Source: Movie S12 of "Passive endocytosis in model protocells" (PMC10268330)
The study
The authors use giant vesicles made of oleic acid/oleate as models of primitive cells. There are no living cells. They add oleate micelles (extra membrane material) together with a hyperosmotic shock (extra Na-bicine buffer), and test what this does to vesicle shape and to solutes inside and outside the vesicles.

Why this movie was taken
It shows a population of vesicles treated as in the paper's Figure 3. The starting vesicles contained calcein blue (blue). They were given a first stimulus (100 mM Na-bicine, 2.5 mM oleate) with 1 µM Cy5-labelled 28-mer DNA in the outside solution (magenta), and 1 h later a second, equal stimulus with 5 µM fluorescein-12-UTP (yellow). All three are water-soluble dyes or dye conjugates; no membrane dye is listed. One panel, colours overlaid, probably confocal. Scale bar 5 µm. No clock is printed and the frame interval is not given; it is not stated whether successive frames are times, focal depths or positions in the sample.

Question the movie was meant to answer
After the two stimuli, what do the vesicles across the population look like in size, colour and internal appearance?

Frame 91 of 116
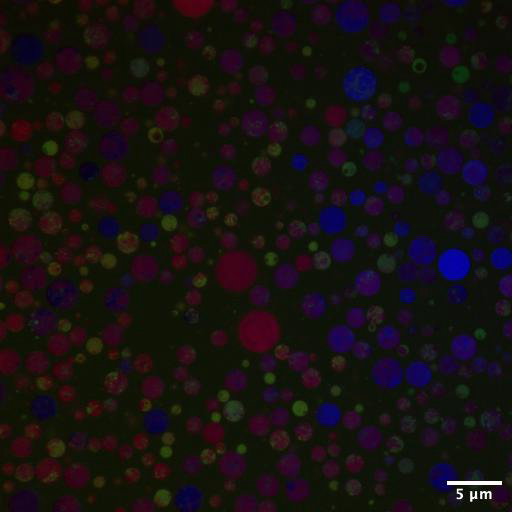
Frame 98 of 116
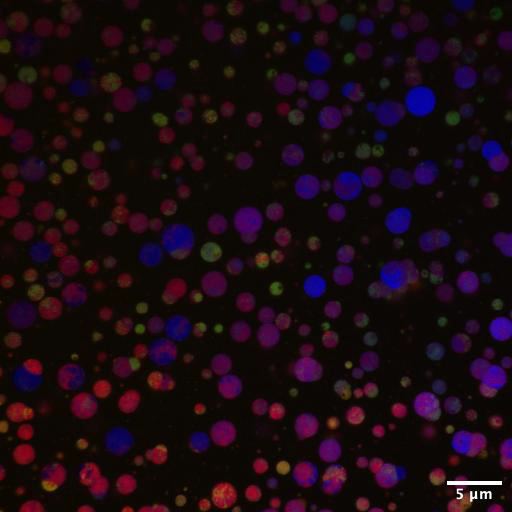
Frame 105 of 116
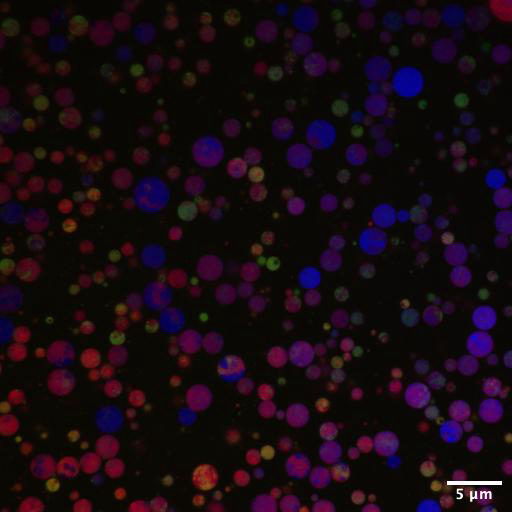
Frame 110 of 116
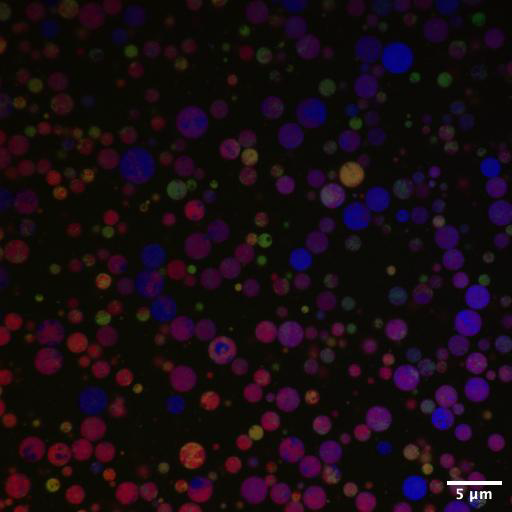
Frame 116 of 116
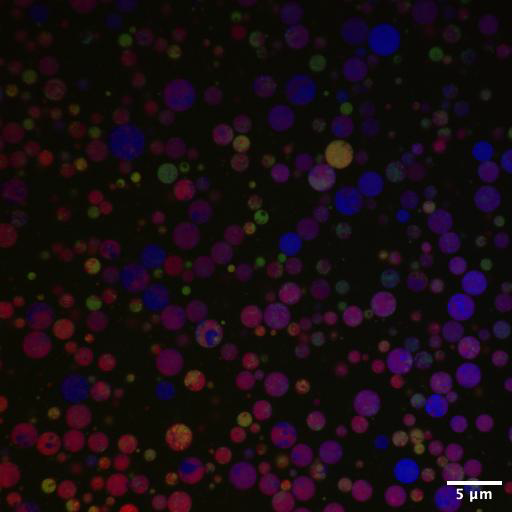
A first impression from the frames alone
Inside-out nesting: a calcein-rich, DNA-poor crescent with a spot inside it, surrounded by DNA-rich solution. Seen: around frame 105 the vesicle shows sharply bounded calcein and DNA regions. By 109-110 the calcein-rich part is a crescent around a small spot, ringed by DNA-rich material, and it is still there at 116, nearer one edge. The notes measured nearly twice the calcein and far less Cy5 in the body than in the ring. Established: inward folding of a calcein vesicle should put outside solution in inner pockets, so the simple expectation is DNA inside calcein. Inference: this is the reverse order, with a possible third level (the spot). One route is that membrane, or a flaccid vesicle, wrapped around a whole neighbouring calcein vesicle, like phagocytosis without machinery. Others are that the outer lumen leaked and resealed while an inner one stayed sealed, or that a large DNA pocket is cut in section. Stacked vesicles are less likely but not excluded.

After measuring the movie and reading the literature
"Inside-out" vesicle is probably just a slice effect
One model protocell seems to hold its original contents inside a shell of swallowed DNA solution, but in slightly earlier frames those contents reach the vesicle's edge, so the closed ring is probably one slice through an ordinary vesicle crowded with compartments.

What cannot be tested comes first. Without a z-stack or membrane dye, nobody can show from this file whether the calcein body is joined to the host's lumen. What follows concerns one vesicle.

When oleate vesicles fold inward they trap outside solution, so DNA should lie inside calcein. The first reader saw the reverse. The picture is real: in 5 of 5 frames 110-114 a Cy5-rich ring closes around a body with about 0.3 of its Cy5 and 1.4 times its calcein, a weaker contrast than claimed. The second candidate is DNA-poor but hardly richer in calcein.

The frames just before undo the simple reading. In 5 of 5 frames 103-107 the vesicle has two calcein regions extending outward to the sampled limit. Profiles to the host edge find no DNA layer outside the bottom region in 5 of 5 frames. For the upper-left region, which is the one later ringed, there is none in 3 of 5; the other two have a faint Cy5 shoulder. That region then lies near the centre, ringed, and by 115-116 is near the opposite edge. Enclosure is thus a feature of some sections, not of the whole record.

The cause of the change is untested. The interior shifts against the drift in 13 of 13 frame pairs, as rolling predicts, but 8 other vesicles do so in 7 to 13 of 13, and compression lag could contribute. The host's fitted radius also grows from 12.5 to 14 px, so focus may have changed. Movie S2 shows how depth changes what looks enclosed.

Some results go against the ordinary reading. An inner calcein compartment pressed to the wall would also reach the edge. The ring has more calcein than DNA-only vesicles nearby predict, as expected if the outer lumen leaked and resealed, though also if lumen lies out of plane. The two calcein regions never join in a section. These keep true reversed nesting at about 12%. Engulfment of a neighbour has no direct support: no wrapping was seen in sampled frames here or in S1 and S5.

The source paper's Fig. 3B iii, from this experiment, shows calcein-rich gaps between large magenta compartments, and its text reports a high internal volume fraction and possible mixing. It does not discuss reversed nesting. Phospholipid vesicles engulfing others are known when adhesion is imposed (PMC12636076).

A survey that recovers the target found no other equally strong enclosed case in 12 sampled frames. I judge the nesting claim unsupported: about 70% an ordinary crowded host in changing section.

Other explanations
1. True reversed nesting by leakage: outer lumen mixed with DNA solution and resealed while an inner compartment kept its calcein (about 10%). For: ring calcein is about 49-69 above background, when DNA-only vesicles nearby have calcein/Cy5 of about 0.17-0.25, predicting about 15; the paper says some mixing between compartments may have occurred; edge contact does not exclude it. Against: a broad calcein crescent lies at the host rim without DNA in 5 of 5 frames. Out-of-plane lumen and coarse colour compression (blocky blue channel) also explain the mixed ring.

2. One vesicle wrapped around another (about 3%). For: shown in phospholipid vesicles with induced adhesion (PMC12636076). Against: no wrapping event in sampled frames here or in S1 and S5; no adhesion agent listed.

3. Separate vesicles stacked or stuck together (about 9%). For: flat interfaces, and neighbours do overlap. Against: one round outline throughout.

4. Real internal rearrangement in an intact host, from edge contact to enclosure (about 5%). Not separated from a changing section.

5. Compression or display alone (about 3%). The Cy5 gap is sharp and persists over ten frames.

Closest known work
Nearest: PMC10268330 (the source, opened). Same system and treatment; Fig. 3B iii shows calcein gaps among large DNA compartments. Left as new: only that one vesicle's slice shows a closed DNA-rich ring around such a gap, which is not evidence of a new structure.

PMC12636076 (opened, passages): giant vesicles engulf smaller ones under depletion adhesion, without proteins. Same: the topology proposed by the first reader. Differs: phospholipid, deliberate adhesion, labelled membranes.

PMC10859933 (opened, passages): osmotic cycles make inward buds that later release cargo into the lumen. Same: nested compartments and mixing. Differs: phospholipid; no reversed order in the passages read.

PMC8785185 and PMC6519160 (search openings only, not opened): endocytosis-like daughter vesicles; artificial phagocytosis by emulsion droplets.

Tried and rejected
Rolling as a demonstrated cause: rejected after the control in a check. The improvement over "unshifted" in a check is guaranteed by taking the best shift, so it is not evidence; only the direction is, and other vesicles partly share it. Rolling without slip was also inconsistent in size (about 3 rad expected for 103-112; the feature moves far less).

First survey missed the target because touching vesicles merged; discarded. The watershed survey finds the target at 107 (rim) and at 110 and 112 (enclosed). Over 12 frames (77-166 vesicles each, repeated between frames), 1-10 calcein-rich, DNA-poor regions' vesicles per frame; the other enclosed hits have body Cy5 0.39-0.58 of the rest, weaker than the target's 0.29-0.35, and many look like blotchy purple vesicles.

Circle fits at 101-102 in a check were on the wrong place and were set by hand; those frames are not used. The printed bar makes these vesicles smaller than most in Fig. 3, so absolute sizes are uncertain.

